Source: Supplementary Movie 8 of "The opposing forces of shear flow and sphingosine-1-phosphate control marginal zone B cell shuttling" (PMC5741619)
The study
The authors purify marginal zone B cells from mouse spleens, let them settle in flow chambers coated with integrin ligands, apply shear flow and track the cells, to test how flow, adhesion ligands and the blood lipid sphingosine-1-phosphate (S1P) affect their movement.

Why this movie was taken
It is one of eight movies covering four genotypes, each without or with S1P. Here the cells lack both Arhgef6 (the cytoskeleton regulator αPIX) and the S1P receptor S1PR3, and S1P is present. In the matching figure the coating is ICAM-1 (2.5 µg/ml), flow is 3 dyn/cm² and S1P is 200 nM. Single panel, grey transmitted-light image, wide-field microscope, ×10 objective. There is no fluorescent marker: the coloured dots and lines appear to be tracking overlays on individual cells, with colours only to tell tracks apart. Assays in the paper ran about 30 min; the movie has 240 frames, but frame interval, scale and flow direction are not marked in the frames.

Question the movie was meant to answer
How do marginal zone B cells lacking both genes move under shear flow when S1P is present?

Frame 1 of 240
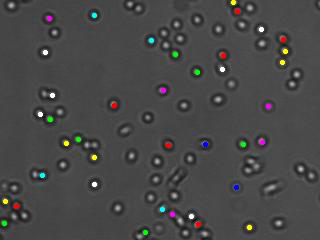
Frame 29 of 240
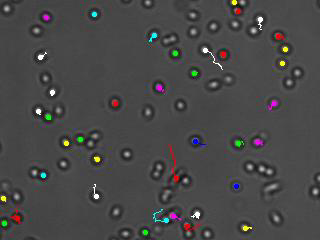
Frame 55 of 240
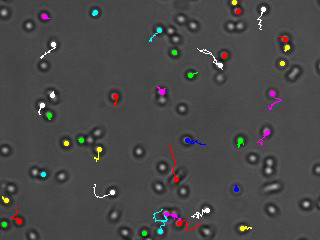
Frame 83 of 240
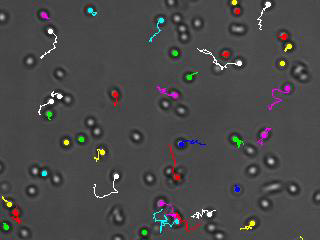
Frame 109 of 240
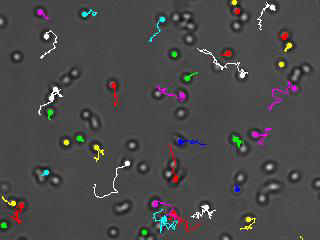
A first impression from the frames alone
Losing S1PR3 as well as αPIX appears to keep the upstream lean in S1P. Seen: these double-mutant cells keep a net lean with S1P. The earlier counts for cells lacking only αPIX with S1P gave 5 of 15 that way and 7 opposite. Inference: S1P signalling through S1PR3 disturbs upstream crawling when αPIX is absent, so αPIX may normally buffer that signal, and the remaining S1P receptors are not enough to cause it. The mean shift is smaller with S1P than without (about one against two diameters), so a weaker effect through another receptor is possible. One movie per condition.

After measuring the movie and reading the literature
Removing S1PR3 lets αPIX-less B cells crawl upstream
In one movie each, B cells lacking both αPIX and the lipid receptor S1PR3 drift upstream in S1P more than cells lacking only αPIX, a difference the source paper had already measured in six mice per genotype.

The tests that would prove this reading, replicate chambers and an S1PR3 antagonist or re-expression, cannot be run on these movies, and the test that could be run, whether losing S1PR3 changes the response to S1P, was not significant. What follows is narrower.

Marginal zone B cells crawl against flow on ICAM-1. The first reader saw that cells lacking αPIX and S1PR3 keep an upstream lean in S1P while cells lacking only αPIX do not.

That contrast is there. Among marked double-mutant cells in S1P, 12 of 38 moved up and 5 of 38 down, a count that alone does not beat chance, but their mean shift is upward (5.8 px, 0.7 to 10.8). In αPIX-less cells in S1P, 3 of 20 moved up and 7 down, with no significant lean. The movies differ (permutation p=0.03). Unmarked cells, tracked separately, agree: 29 of 49 up and 5 down, against 13 of 37 up and 9 down, a difference of 23.6 px per 240 frames [7.8, 39.2] that survives chaining fragments and resampling by image block. Drift and tracker bias do not explain it.

One sub-claim fails. The smaller lean with S1P than without in the double mutant appears in marked cells (p=0.014) but not in unmarked ones (+3.4 [-16, 24]). Marking or measurement differences probably explain it, so it is poor evidence for a second receptor, though a modest drop is not excluded.

The source paper already has the result. Fig. 7 plots all eight conditions, six mice per genotype: S1P lowers the migration index in wild-type and, more strongly, αPIX-less cells, with no significant change marked in either genotype lacking S1PR3. The text says the effect was 'completely abolished' in the double mutant and cites these movies. Fig. 8 shows mislocalised αPIX-less cells back at wild-type level in double-mutant spleens, Fig. 9 draws S1PR3 as the counterforce, and Supplementary Fig. 9 shows the double mutant strongly upstream without S1P at this ICAM-1 dose.

Seen: a difference between two movies, matching published replicates. Untested: why. 'αPIX buffers S1PR3' fits the reported interaction, but wild-type cells are inhibited too (Fig. 5), so αPIX at most limits the effect. S1PR1 down-regulation or compensation is the authors' suggestion, also untested.

Verdict: real, and the paper's own central result; low interest as a new finding.

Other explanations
1) Chamber-to-chamber variation. Could explain the movie contrast alone (one chamber each, marked p=0.03); argued against by Fig. 7b replicates. About 5% as the whole explanation.
2) Residual S1P action through another receptor in the double mutant. For: marked cells of Movie 8 lean less than those of Movie 4 (p=0.014), and mean index is slightly lower with S1P in Fig. 7b. Against: that drop is not marked significant, and unmarked cells show none (+27.8 v +23.9, difference +3.4 [-16, 24]), though that interval does not exclude a modest drop. About 10%.
3) Which cells were marked. In Movie 8 marked cells average +5.8 px and unmarked about +28 px per 240 frames, though the two measures differ (whole-track mean v pooled fragments). Likely, about 65%, for the 'smaller lean' sub-claim; why the sets differ is unknown.
4) Stage drift or passive transport. Unlikely: stationary cells move at most 1.5 px, and motion is against the flow if the movies share the figures' orientation (inferred; flow is not marked in the frames).
5) S1PR1 down-regulated in the chamber, leaving S1PR3 as the active receptor. Suggested by the authors, untested, compatible with the best explanation.

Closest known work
PMC5741619 (source, opened): nearest. Same cells, conditions and conclusion, with replicates and spleen rescue. Left as new: only the unmarked-cell count, and the untested word 'buffer'.
PMC10651737 (review, opened at passages): cites the source for upstream crawling of marginal zone B cells, but describes crawling as lost when S1P signalling is ablated, the opposite of the source.
PMC6527389 (search result only): CD4 T cells crawl upstream on ICAM-1, downstream on VCAM-1; no S1P or αPIX in the opening.
PMC13741953 (search result only): LFA-1 signalling in upstream migration of KG-1a cells; no S1P in the opening.
PMC5855613 (search result only): S1P in peritoneal B cells; no flow in the opening.

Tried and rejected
Stage drift, tracker direction bias and link radius, frozen frames and sideways bias do not explain the lean. Fragmented tracks counted as separate cells: chaining and block resampling keep Movie 8 above Movie 6. Came out against or null: marked up/down count in Movie 8 (p=0.14), interaction in both sets, and Movie 8 v 4 reduction, which is absent in unmarked cells. Not runnable: replicate chambers, antagonists, re-expression, and Movies 1 and 3 (movie limit reached). Caveats: chaining is approximate, and dot stitching may merge or lose a few cells.

